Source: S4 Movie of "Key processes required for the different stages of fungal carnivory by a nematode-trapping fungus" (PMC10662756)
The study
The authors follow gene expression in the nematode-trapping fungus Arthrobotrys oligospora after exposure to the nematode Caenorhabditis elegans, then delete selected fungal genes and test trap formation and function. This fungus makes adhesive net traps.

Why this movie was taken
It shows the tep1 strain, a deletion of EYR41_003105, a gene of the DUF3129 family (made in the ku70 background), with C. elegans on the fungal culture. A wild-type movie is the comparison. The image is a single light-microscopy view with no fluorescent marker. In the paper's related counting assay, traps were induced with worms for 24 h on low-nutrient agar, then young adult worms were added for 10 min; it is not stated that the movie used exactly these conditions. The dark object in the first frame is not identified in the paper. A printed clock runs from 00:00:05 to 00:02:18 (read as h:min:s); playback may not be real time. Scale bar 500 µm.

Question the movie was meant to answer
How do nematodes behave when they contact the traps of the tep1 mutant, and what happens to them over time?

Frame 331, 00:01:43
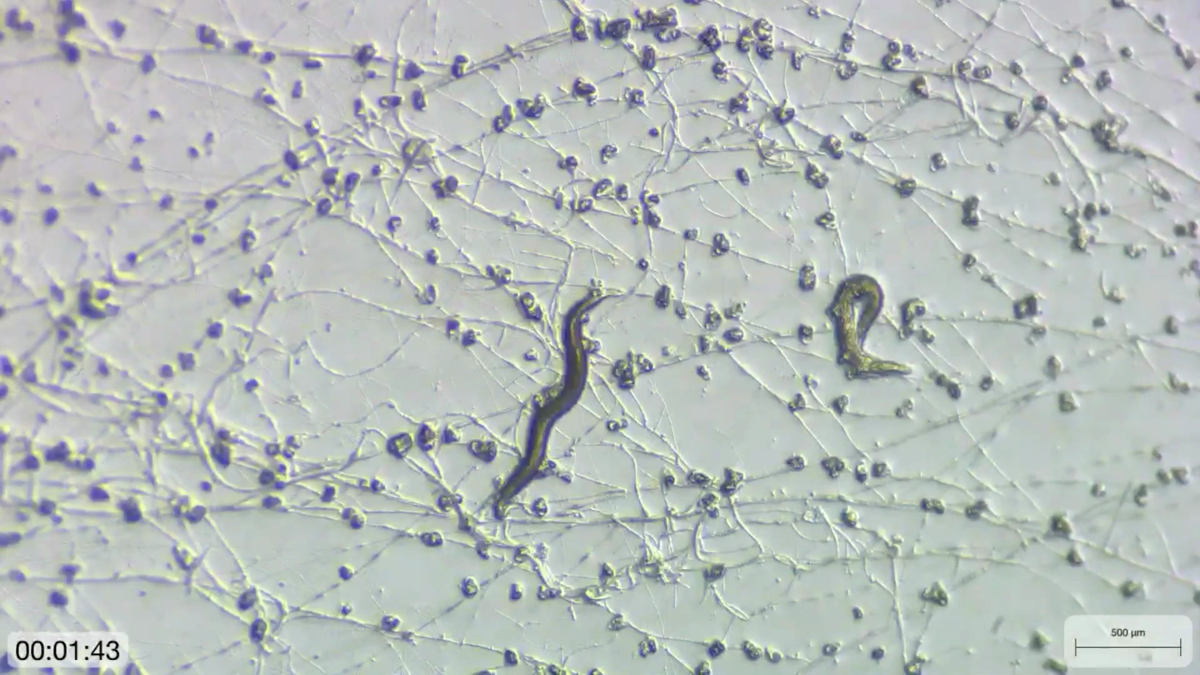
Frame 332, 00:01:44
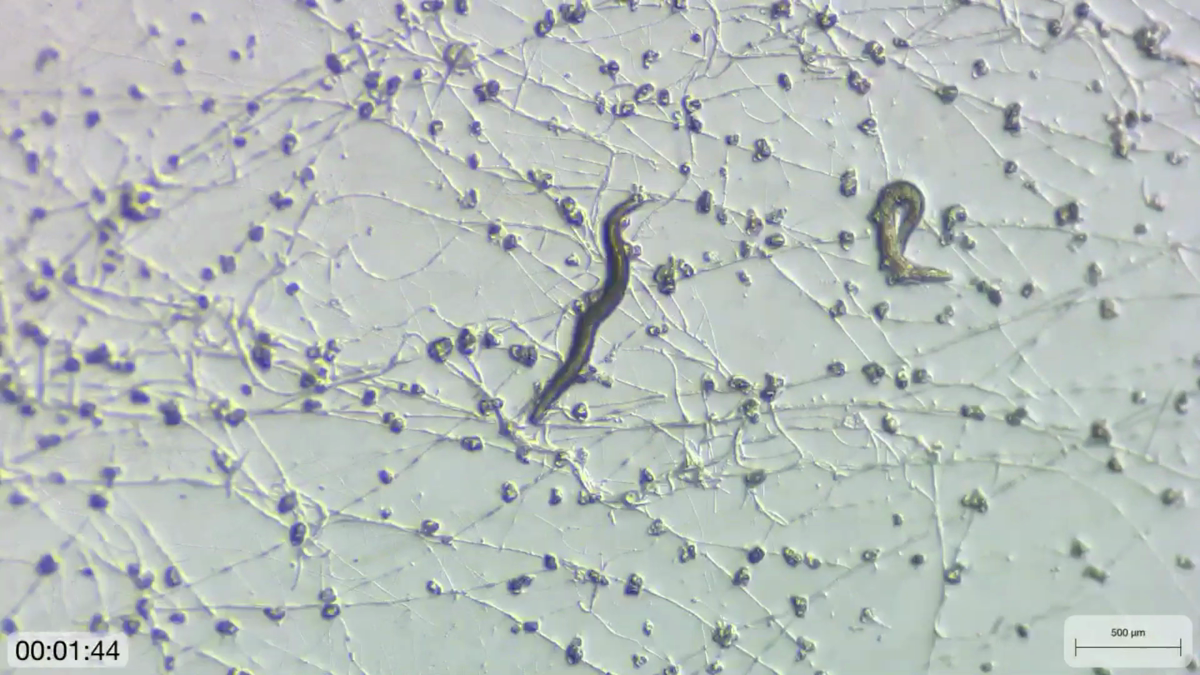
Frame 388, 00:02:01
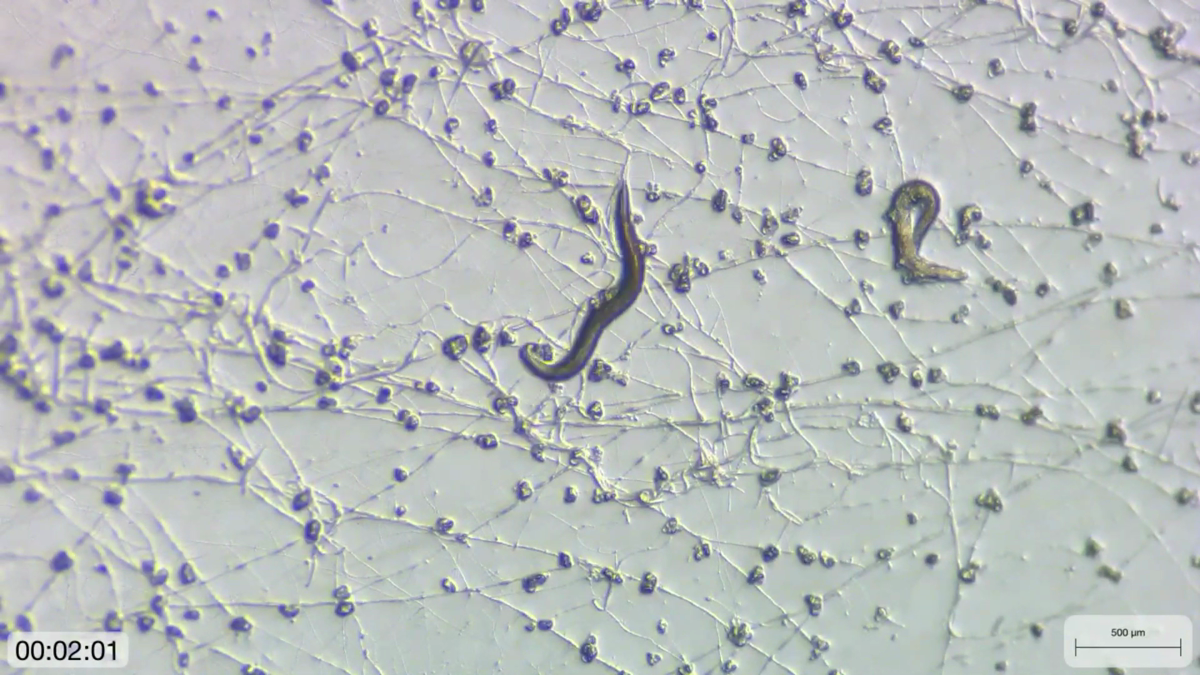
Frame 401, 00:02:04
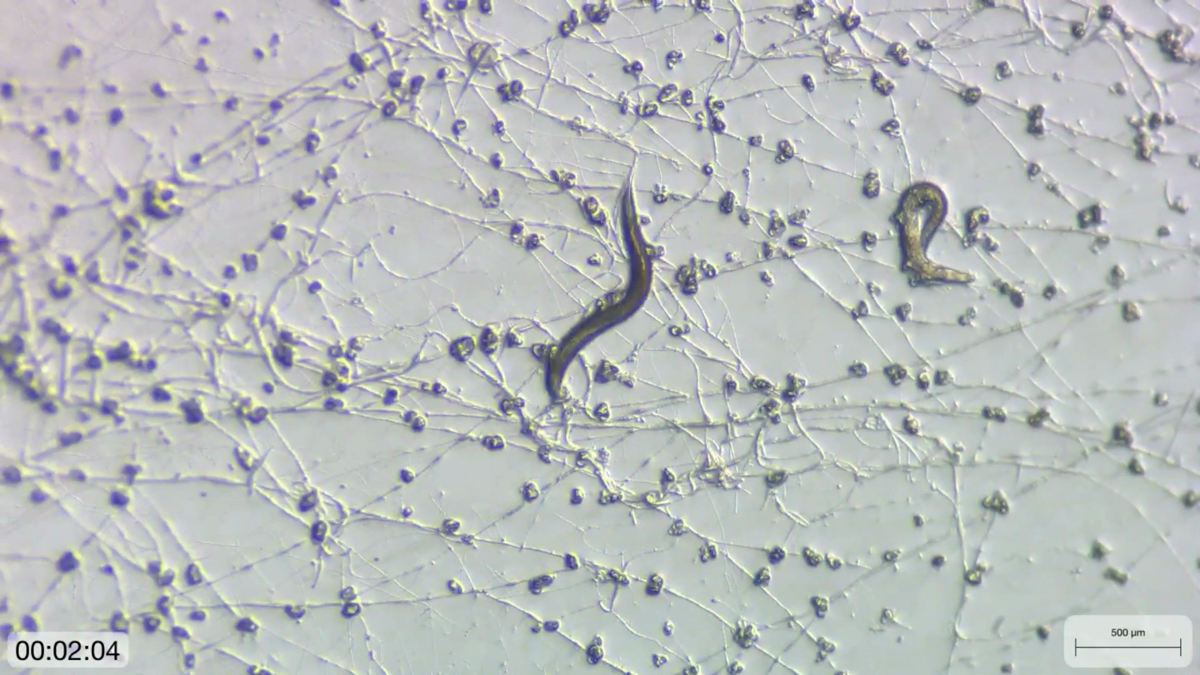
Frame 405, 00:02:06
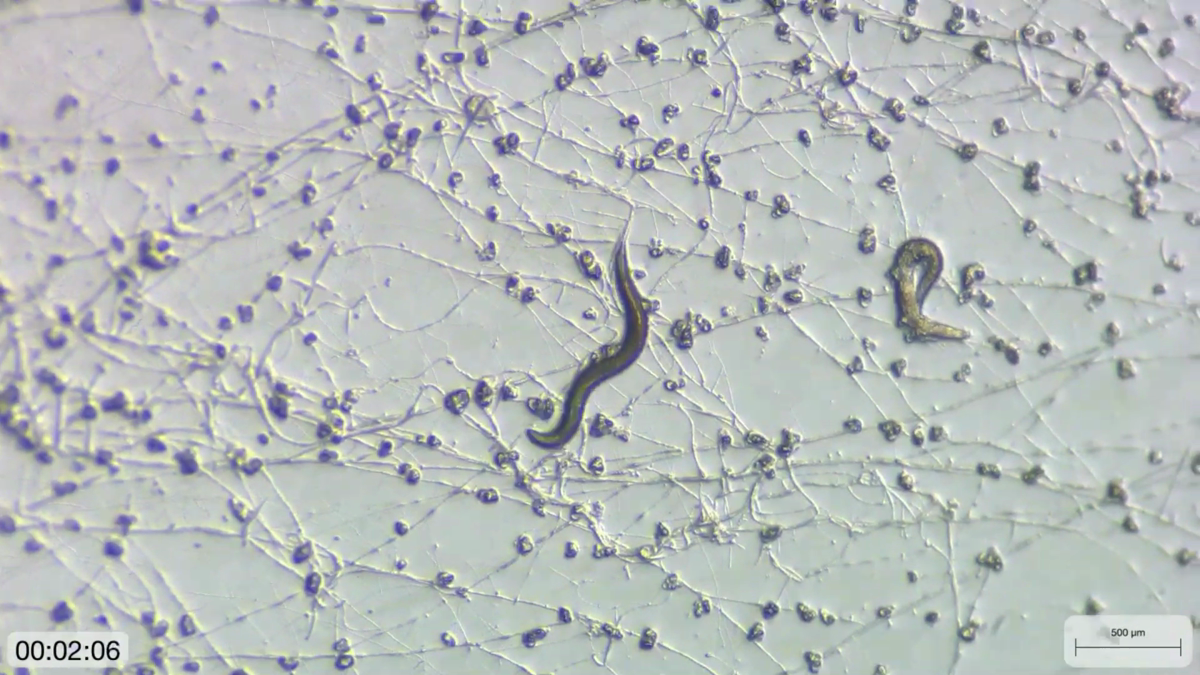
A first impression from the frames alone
Abrupt change from escape to a stall of about 35 seconds: weak grips may add up to a threshold. Seen: earlier pauses lasted about a second. After the dense band, the mid-body and tail stay within tens of micrometres of the same traps to the end, while the head and rear keep bending. Inference: holding may depend on the number of simultaneous contacts, so tep1 adhesion would be reduced and not absent. A dwelling or searching worm remains possible because it does not thrash.

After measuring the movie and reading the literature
Worm finally stalls on weakened fungal traps
In one film, one worm crawls freely for about 95 seconds over traps of a mutant fungus that catches poorly, then stops moving along for 37 seconds until the film ends; it may have been one of the few worms such traps still catch, but no test here shows that the traps held it.

What is missing comes first. Nobody prodded the worm, the film ends during the stall, and it is one worm in one film. The test that could be run, whether traps touching the stalled worm bend, gave no support: of three that could be matched, two moved only 10-13 um and the third match was unreliable.

The net traps of Arthrobotrys oligospora normally hold a worm on contact. Without TEP1 they mostly fail, and here one adult crawls over trap after trap for about 95 s. Then it stops. With stage motion removed, its speed fell from about 200-300 to 18 um/s at frame 322, and it moved 77 um net in the remaining 36.8 s; no earlier stay exceeded 2.1 s. It had slowed somewhat beforehand. The head kept sweeping over several hundred micrometres, and the tail swung once before settling. So the stall is real, a few seconds earlier than reported.

Why it stopped is inferred. Residual adhesion is my best guess, at about 60%. It fits the paper's count of about 10% captured on this strain. Quietness does not rule it out, since the one wild-type worm filmed also lay fairly quiet for 36 s while held. But several measurements count against it. A small trap and a cluster were altered as the worm passed, before it stopped, so they do not show holding; I had first taken them as support. A trap near the head was pushed and sprang back. And 40% of the body area was immobile, against 4-10% in the held wild-type worm. A voluntary pause stays open at about 25%, although neither this worm nor the sso2 worm paused more than about 3 s while crawling freely.

The idea that weak grips add up to a threshold came out against. Just before the stall the worm had 5-8 neighbouring traps, or up to 12 by another count, while moving at up to about 350 um/s; in the stall it had 7 falling to 3-6. Over the crawl, neighbours and speed were weakly related (rho -0.18, p = 0.09). Neighbouring is not adhering, so this weakens the idea without excluding it.

The source paper already reports that capture on tep1 is reduced and not absent, with trap number not significantly changed. A later study finds partial escape when the worm's cuticle is altered; trapping-induced quiescence takes 15-20 min, too slow for this. What remains new is the time course of one worm, and interest is low.

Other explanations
1) Voluntary pause or local search: about 25%. For: a still body, a sweeping head, no thrashing, no trap bending. Against: no comparable pause in about 95 s of crawling here or about 80 s of free crawling in sso2 (one worm each). The sso2 worm did linger for up to 13.7 s before leaving.
2) Additive threshold in number of contacts: about 7%, a special case of the main reading. For: several flank traps; a weak negative trend (rho -0.18, p = 0.09). Against: the test came out against it, with as many or more neighbouring traps while the worm crawled at up to about 350 um/s. Adhesive bonds cannot be counted.
3) Snagging on hyphae or obstruction by the hyphal bundle: about 10%. For: head at a bundle at frame 325, tail tip later at a hypha. Against: it crossed similar bundles before.
4) Trapping-induced quiescence: under 3%; published onset is 15-20 min and the head moves.
5) Artefact of stage or encoding: under 2%; the head moves, and background traps keep registration.

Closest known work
PMC10662756 (source, opened): nearest. Same strain and movie, about 10% captured in 10 min. Left as new: only the time course of one worm's stall; endpoint counts have none.
PMC12237271 (opened, passages): nhr-66 pathway worms escape WT traps at about 40% in 10 min; partial holding from the prey side, no contact-number analysis in the passages read.
PMC12205622 (opened, passages): trapped WT worms struggle about 20 min, then go quiescent; capture was 100%, so no escapes.
PMC9863257, PMC12471864, PMC4778117: search abstracts only, not opened.

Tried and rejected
Trap displacement as evidence of holding: withdrawn. The altered traps changed before the stall, and a test of all matchable traps found no reliable bending in the stall. That test can detect displacement (one crossed trap moved 43 um, score 0.90), but only 3 stall traps were matchable, so it is weak.
Template matching at full resolution failed for the two altered traps. The first contact count was wrong during the stall because hidden traps left the moving map; recounted in a check. Two scripts gave no output and were replaced. "No thrashing means not held" was rejected from one WT worm. That WT stay used a 150 um radius and the tep1 stall 80 um, so they are similar, not matched. Immobile-area fractions are rough because masks include attached traps.

